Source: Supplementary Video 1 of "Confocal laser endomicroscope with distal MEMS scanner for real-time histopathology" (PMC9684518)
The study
The authors built a thin, flexible confocal endomicroscope (tip 2.4 mm in diameter) with a miniature scanning mirror in its tip. They passed it through the working channel of a colonoscope to image the colon lining of patients during routine colonoscopy, in normal tissue and several disease conditions.

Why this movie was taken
It is the normal-tissue example, from the sigmoid colon of a living person. The tip is held against the mucosa. The only contrast is fluorescein (488 nm excitation), injected intravenously or sprayed on the surface; which was used here is not stated. Single greyscale panel, brighter meaning more fluorescein signal; one horizontal optical section, field up to about 250 × 250 µm. Captured at 10 frames per second; no clock is printed, and it is not stated whether all frames are consecutive. Frames were post-processed (scan-phase correction, noise filtering, contrast adjustment). Endoscope movement, breathing and gut peristalsis can shift the view. Scale bar 50 µm.

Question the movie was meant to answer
What tissue architecture and cellular detail, if any, can be made out in normal colonic mucosa with this instrument?

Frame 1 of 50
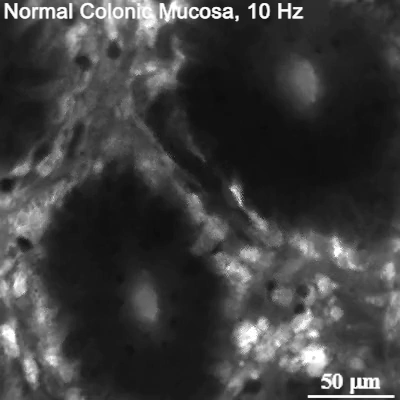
The lining of the sigmoid colon is a sheet of epithelium folded into tubular crypts, set in a connective tissue, the lamina propria, that holds capillaries, fibroblasts and immune cells. In crypts generally, stem cells at the base renew absorptive colonocytes and mucus-secreting goblet cells, which move up toward the surface while the epithelium takes up water and salt and keeps luminal contents out.

This optical section cuts two crypts across. Each has a broad epithelial wall, roughly 40 µm thick in the lower crypt, that holds little fluorescein, around a small oval lumen that does. Tight junctions and cell membranes probably keep dye out of the epithelial cells, so individual colonocytes and goblet cells cannot be told apart here. Dye in the lumen could have entered from the surface or leaked from tissue, since the route of delivery is not stated.

The lamina propria between the crypts is dye-rich and packed with rounded bodies about 10 µm across, probably stromal and immune cells. A slender dye-poor channel between the two crypts may be a capillary, its red cells excluding dye; movement inside it would test that. The well-spaced crypts with single, compact lumens fit normal mucosa. The movie now tests how much cellular detail and flow survive in living tissue.

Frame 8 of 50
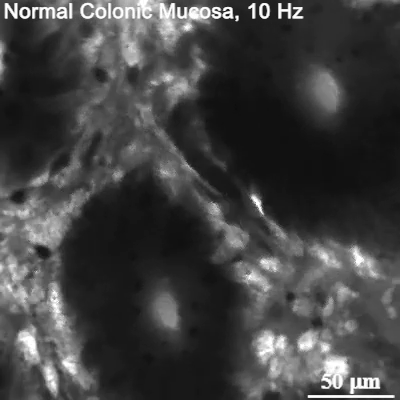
The mucosa moves here as one connected sheet: both crypts and the stroma between them shift about 12 µm together, with the crypt lumens keeping their size and spacing. Cells cannot migrate that far in under a second (0.7 s if frames are consecutive), so breathing, peristalsis or slippage of the tip is the likely cause. A few stromal cells beside the lower crypt dim or change outline while neighbours stay recognisable, probably because the section has also moved slightly in depth.

The slender channel keeps its walls and its dye-poor interior, with no discrete cell seen passing through it. That leaves the capillary idea open: red cells commonly travel tens of micrometres or more in 0.1 s, too far to follow at this rate, and a narrow cleft could look the same.

Most dye-excluding spots in the lamina propria travel with their neighbours, as resident cells or small vessels cut across would. One of a pair in the stroma between the crypts, about 8 µm across, does not: it creeps about 5 µm past its partner toward where the stroma narrows, with dye-rich material close behind it. That could be a cell drifting slowly in a vessel, or a loose body carried by shear.

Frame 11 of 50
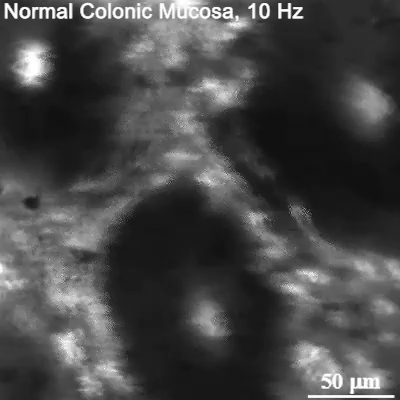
The mucosa slides again as one sheet, about 25 µm in 0.3 s if frames are consecutive, and brings the lumen of a third crypt fully into view. The crypts keep their spacing and rounded outlines, which fits passive drag by breathing, peristalsis or tip slippage. The new lumen, roughly 20 × 25 µm, holds more fluorescein signal than its neighbours, perhaps because more dye or secretion collects there or because the section cuts that crypt at a different level.

Stromal cells lose their sharp outlines and look stretched along the slide, but fast motion during each scan explains this better than cells changing shape.

A dye-excluding body below the third crypt shifts only about 7 to 8 µm, far less than the tissue. It may be an oblique vessel whose cut point moves with depth, a displaced cell, or uneven scan distortion. The creeping body in the stroma between the crypts seems to turn back by 3 to 4 µm against its partner, though smearing makes that uncertain. The slender channel persists, with no flow resolved.

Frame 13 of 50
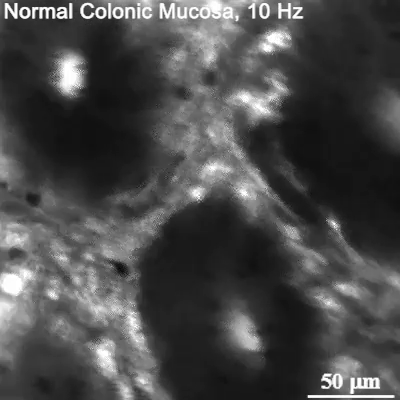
The mucosa keeps sliding as one sheet, about 10 µm per frame, and the three crypts hold their arrangement. Against that moving background, the dye-excluding body below the third crypt moves only 2 to 3 µm while the crypts travel just over 20 µm, and a similar body at its outer side also lags. A spot beside the lower crypt, by contrast, rides with the tissue. The lagging bodies, about 8 µm across, could be blood cells in a pericryptal capillary, passing its wall at roughly 100 µm/s if frames are consecutive. They could equally be specks held against the tip, and their near-stillness in the field favours that. This also weakens the oblique-vessel idea, which would need depth change to cancel the slide almost exactly.

In the strand between the upper crypts, the other dark body slips a further 4 to 5 µm back past its partner, away from where the stroma narrows, so its retreat is probably real.

Stromal cells regain crisp outlines, so their stretched look was not lasting deformation. A very dye-rich rounded body, about 13 µm wide, comes clearly into view in the lamina propria, either a cell or a cut vessel. The slender channel still shows no resolved flow.

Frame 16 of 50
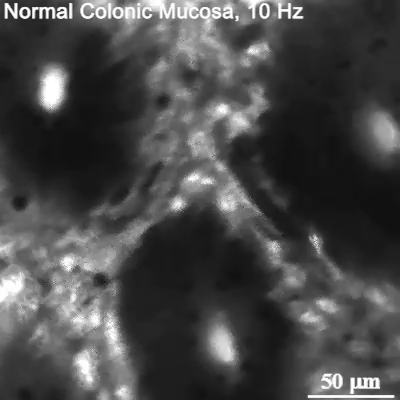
In the stromal strand between the upper crypts, the dye-excluding body is now clearly travelling backward. It retreats about 10 µm past the dark spot beside it, away from the narrowing between the crypts, at roughly 30 µm/s if frames are consecutive, and the dye-rich material behind it withdraws too. A cell in a column of plasma flowing slowly in reverse would do this. Movement of loose material, or a slanted structure cut at a changing depth, could look similar, and no vessel wall is resolved.

The mucosa almost halts, then moves as one sheet by about 12 µm with its sideways drift reversed. The second crypt's lumen, nearly lost at the edge, comes back into view, as breathing or an unsteady tip would cause. The three lumens stay compact.

The dye-excluding body below the third crypt moves about 8 µm in roughly the same direction as the tissue, which weakens my idea of a speck fixed to the tip. It still slips some 6 µm against the crypt, so loosely dragged material or a slowing blood cell both remain possible.

Narrow dye-poor slits along the third crypt's base sharpen when motion eases; they may be pericryptal capillaries or clefts. Faint dark spots, 8 to 10 µm across, show in the second crypt's wall. They could be goblet-cell mucin, since goblet cells look dark in fluorescein endomicroscopy of normal colon (PMC4856267), or overlying debris.

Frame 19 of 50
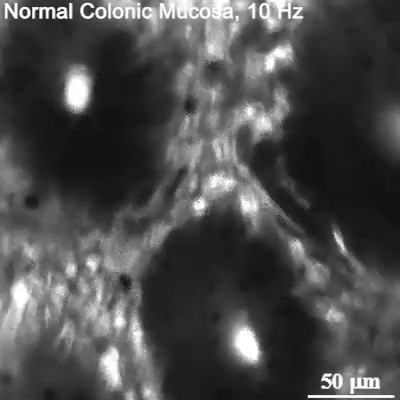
The dark body in the stromal strand between the upper crypts finishes its retreat and turns round. It backs away another 6 to 7 µm past the neighbouring dark spot, then in the final step starts forward again by nearly 2 µm, with the end of the dye-rich column still next to it. A change of direction fits to-and-fro flow under an unsteady pressure, which is a guess; loose material or a depth change could mimic it.

The mucosa meanwhile slides about 15 µm as one sheet, its sideways drift reversed again, and carries the second crypt's lumen to the edge. The other two lumens keep their spacing, so the push still looks external. Stromal cells appear drawn out crosswise to the sideways drift as the tissue swings into a new direction, so this is probably smear from movement during the scan.

The lower crypt's lumen brightens steadily. Secretion or fresh dye leakage could do this, but 0.3 s is short, and a small shift in depth that brings the lumen's contents into better focus is more likely.

The dye-excluding body below the third crypt covers only about 6 µm, while the one beside the lower crypt rides with the tissue. Repeated partial lag favours loose material dragged between tip and mucosa over a blood cell. Faint dark spots, about 4 µm across, in the lower crypt's wall travel with its lumen. That favours structures within the epithelium, possibly goblet-cell mucin, over loose debris.

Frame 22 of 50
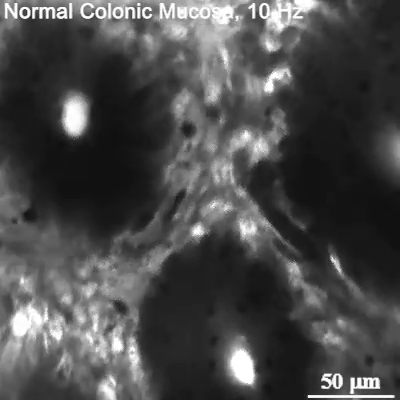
The dark body in the lamina propria between the upper crypts is now advancing steadily, toward the junction of the three crypts, with a dye-rich column directly behind it. It covers about 27 µm, twice as far as the tissue, while a neighbouring dark spot moves only with the stroma. It slips about 4 to 5 µm past its surroundings in every step, or roughly 45 µm/s if frames are consecutive, and does not slow as the mucosa slows. Having just retreated along the same line, it is the best candidate for flow so far: a blood cell and plasma shifting to and fro in a small vessel. Its independence of the tissue's speed argues against simple drag, but no vessel wall is resolved.

The mucosa slides about another 13 to 14 µm as one sheet and slows as it goes, which still fits outside motion. As it slows, stromal cells regain their outlines and a dye-poor slit beside the third crypt sharpens, so their drawn-out look was motion, not deformation.

The body below the third crypt again lags, covering about 8 µm. Dark spots in the lower crypt's wall keep pace with its lumen, further support for structures within the epithelium.

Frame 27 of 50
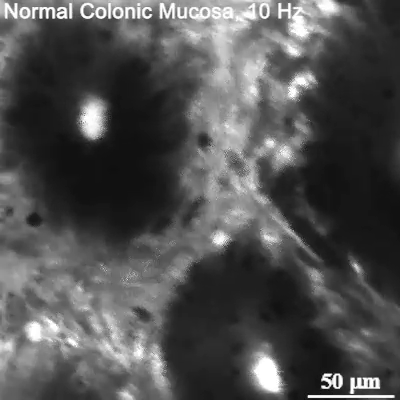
The dark body in the lamina propria between the upper crypts keeps advancing along the stromal strand, probably in slow flow. It covers nearly 30 µm, while the neighbouring dark spot and the crypts move only about 11 to 15 µm. For the first 0.3 s the mucosa barely creeps, yet the body slips some 30 µm/s past it, if frames are consecutive. When the tissue then slides sideways, the body keeps heading along the strand, slipping nearer 50 to 60 µm/s. Dragged debris should follow the tissue, so drag alone does not explain this.

The dye-rich column advances behind it, rounded at its leading edge, and the body lengthens into a crescent ahead of it. A blood cell or small cell cluster pushed by plasma through a capillary or venule would explain this; vessels in healthy colon averaged about 11 µm wide in other endomicroscopy work (PMC6604483), enough for a body this size. Such slow flow could reflect pressure from the tip. Fluid moving between tip and mucosa remains possible, because no vessel wall is clearly resolved.

The body below the third crypt lags again, moving about 4 µm. Stromal cells and the slit beside that crypt blur as sliding resumes, without evidence of real change.

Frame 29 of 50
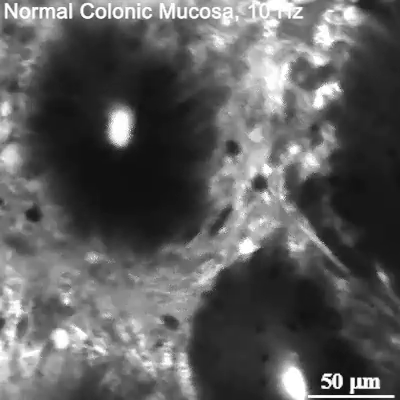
The body in the lamina propria between the upper crypts keeps advancing along the stromal strand, which still fits slow flow. Net of the tissue's slide of about 17 µm, it slips roughly 8 µm in 0.2 s, or about 40 µm/s if frames are consecutive, while the dark spot beside it rides fully with the crypts. It reaches the junction where the stroma narrows between the three crypts, with the dye-rich column still behind it. It is now round and about 9 µm across, so its crescent shape was more likely scan distortion or brief deformation than a cluster lengthening. A single blood cell ahead of plasma fits this size, but still no vessel wall confirms it.

The body below the third crypt hardly moves in the field, which swings the evidence back toward loose material held at the tip. The slit beside that crypt travels with the tissue and sharpens to about 17 µm long, so it is a fixed part of the mucosa, perhaps a pericryptal capillary or cleft. Stromal cells smear crosswise, then recover, as expected from tissue motion.

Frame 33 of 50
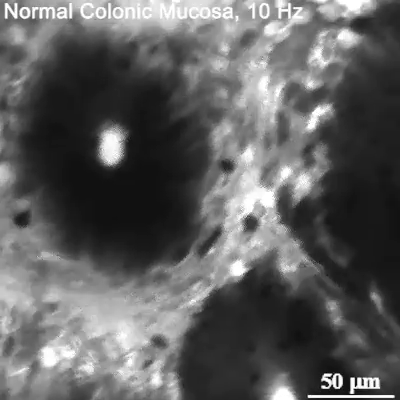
The dark body in the lamina propria keeps advancing past its neighbours, probably in slow flow, but it now nearly stalls where the stroma forks between the crypts. Measured against the dark spot beside it, the body gains about 13 µm over the interval. Most of that comes in the first 0.3 s, at roughly 40 µm/s if frames are consecutive, and only about 1 µm in the last step. Behind it, the dye-rich material brightens and broadens into a forked front, as plasma held up behind a blood cell at a branch or narrowing might. A small depth shift could also brighten it, and no vessel wall is resolved.

The crypts and the slit beside the third crypt ride together, about 12 µm. The thin dye-rich strand between the second and lower crypts blurs and fades, and the lumen of the third crypt softens, suggesting a depth change rather than altered tissue.

The body below the third crypt now moves about 7 µm, mostly sideways with the tissue, so it is not fixed to the tip; loosely dragged material still fits.

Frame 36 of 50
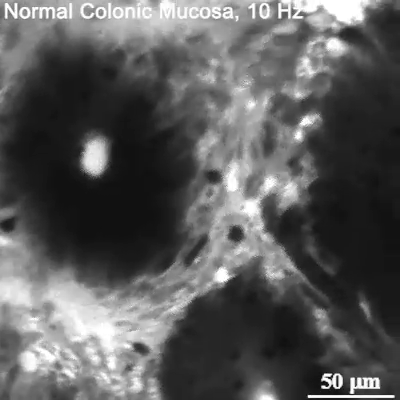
The dark body has stopped in the stroma where the three crypts meet: it rides about 10 µm with the mucosa and changes position against its neighbouring dark spot by no more than about 1 µm. A blood cell lodged at a vessel branch or narrowing would do this, but so would loose material now pressed against the tissue.

Behind it, one arm of the dye-rich fork fades while the other keeps its place. That weakens my idea of plasma building up behind a blocked cell; drainage, mixing or a small depth change are all possible. Further back along the strand, a dye-rich patch lengthens and advances about 6 µm past the dark spot, mostly in the last two steps, at roughly 20 to 40 µm/s if frames are consecutive. Fluid may therefore still be moving, perhaps along a neighbouring path, though no vessel wall confirms it.

The slit slides with the crypts, and the body below the third crypt lags by only about 2 µm, so nearly everything is now coupled to the tissue.

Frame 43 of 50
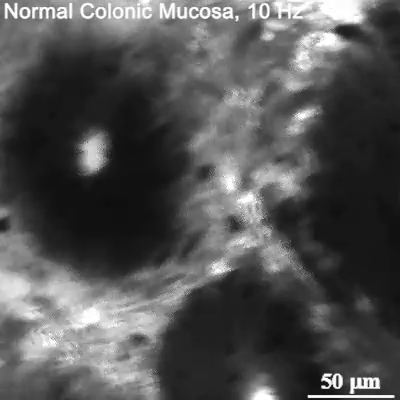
The dark body stays lodged where the stroma forks: it keeps its place against the slit, the fork and the third crypt to within about 2 µm. The neighbouring dark spot instead shifts 3 to 4 µm against all of them, so the mucosa itself probably flexes a little. The dye-rich patch behind the body rounds into a teardrop and closes on it by about 3 to 5 µm, mostly in the first 0.5 s, or roughly 10 µm/s at most if frames are consecutive. Slow, fading fluid movement would do this, but local flexing accounts for part of it. A depth change cutting a slanted vessel differently is also possible, since fine dye-rich strands sharpen nearby.

The body beside the lower crypt travels with the tissue, as before. The one that lay below the third crypt is now at that crypt's outer edge, almost out of view, and holds its place there while the tissue's slide eases and reverses, which again favours loose material at the tip. In the final step the mucosa jumps back about 6 µm, and lumens and stromal cells smear together; a jolt explains this better than cellular change.

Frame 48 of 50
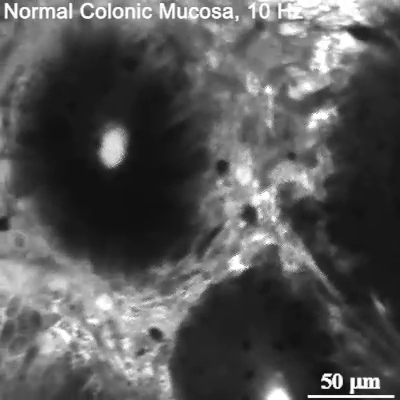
The lodged dark body comes loose and slips back. Over the first 0.4 s it moves about 6 µm away from the fork, back along the stromal strand, measured against the fork, the slit and the third crypt, or roughly 15 µm/s if frames are consecutive; in the last step it holds still. The dye-rich teardrop moves less than about 1 µm, so the gap between them narrows by about 7 µm. A blood cell sliding back from a vessel branch as tip pressure changed after the jolt would fit, but then the dye-rich material might be expected to move too. Loose material shifting against the tissue also fits, since no vessel wall appears.

The mucosa slides about 5 µm in the first step, then eases to 1 to 3 µm per step. As it slows, lumens, stromal cells and the slit regain sharp edges, so the jolt left no lasting change in them. A thin, straight dye-rich strand between the second and lower crypts sharpens too, possibly matrix fibre or a capillary.

The body beside the lower crypt rides with the tissue, while the one at the third crypt's outer edge stays fixed in the field, so it is probably debris on the tip. Beyond the third crypt, packed dye-poor bodies about 10 to 12 µm across, with brighter rims, come into view, perhaps immune cells or neighbouring epithelium.

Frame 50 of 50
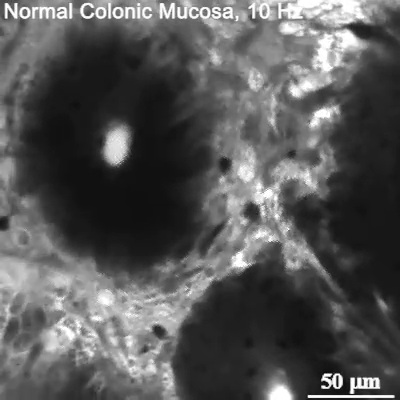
Flow along the stromal strand still appears stalled. The dye-rich teardrop and the lodged dark body move 2 to 3 µm with the mucosa and shift by less than about 1 µm relative to the nearby dark spot. Whether this is a blood cell and plasma held in a small vessel or loose material pinned against the tissue remains unsettled, since no vessel wall appears.

With the tissue nearly at rest, fine dye-rich strands beside the lodged body sharpen, and a ring-like body near the third crypt's outer side shows a clearer rim, perhaps a stromal cell or a capillary cut across. The body at that crypt's outer edge stays fixed in the field, again fitting debris on the tip.

Through all the sliding, the crypts kept compact lumens and dye-poor walls, consistent with normal mucosa and an epithelium that largely excludes fluorescein. Crypt architecture and some stromal bodies are visible, but individual colonocytes and goblet cells are not, and capillary flow remains unproven.

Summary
Normal colonic epithelium folds into tubular crypts, separated by a lamina propria that carries their blood supply and immune cells. Here the epithelium holds little fluorescein, probably because its membranes and junctions keep dye out, while the stroma and crypt lumens hold more. Times assume consecutive frames.

From 0 to 1.2 s the mucosa slid about 60 µm as one sheet, bringing a third crypt fully into view. It then moved more slowly and swung back and forth sideways, for a net slide of roughly 105 µm by 4.9 s. Crypts kept their arrangement, so breathing, peristalsis or tip slippage probably drove the motion.

In the stroma between the upper crypts, a dye-excluding body moved to and fro past a neighbouring dark spot. It crept forward about 5 µm by 0.7 s, retreated about 25 µm by 1.7 s, then turned and advanced about 60 µm by 3.3 s, at about 30 to 50 µm/s, and stopped where the stroma forks. For most of this, dye-rich material moved with it. Between 4.2 and 4.6 s it slipped back about 6 µm. Slow, reversing capillary flow is plausible but unproven.

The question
The movie answers this partly. Architecture is clear: frames 1, 13, 36 and 50 show well-spaced crypts with single compact lumens, thick dye-poor walls and continuous stroma, all consistent with normal mucosa. Cellular detail is limited. Rounded stromal bodies about 10 µm across are visible (frames 1, 36 and 50), but their cell types are not, and fast sliding blurs them.

Individual colonocytes and goblet cells cannot be identified with confidence. Small dark spots in the lower crypt's wall, some of them close around its lumen (frames 19 to 24), travel with the epithelium. They may be mucin, since goblet cells look dark in normal colon imaged this way (PMC4856267). Frames 13 to 34 suggest flow, but no vessel wall confirms it. One patient site without a diseased comparison cannot show diagnostic accuracy.

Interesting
1. The dark body moved backward, forward to a fork, then slightly back, along one line and without following the tissue's speed. This could be a blood cell in a capillary whose flow reverses and fails under changing tip pressure. Loose material between tip and mucosa, or a slanted structure cut at changing depth, could look similar, although the surrounding tissue showed no matching return in depth when the body turned. Confidence is low to moderate. Faster imaging with labelled plasma or red cells, at varied tip pressure, would test it.

2. The lower crypt's lumen was dim at 0 s and at the top of the display range by 1.8 s. The wall around it brightened too, while the third crypt's wall darkened, so a uniform contrast change alone does not explain it. A drift or tilt in depth is more likely than mucus release or dye leakage in so short a time. I am confident the displayed signal rose, but not that lumen content changed. Depth stacks with raw intensities, comparing intravenous and sprayed dye, would separate these.

3. Packed dye-poor bodies with brighter rims, about 10 to 12 µm across, appear beyond the third crypt by 4.3 s. They could be a cluster of immune cells or the epithelium of another crypt cut across. Identity is uncertain; depth stacks and a matched biopsy stained for CD45 and EpCAM would test it.

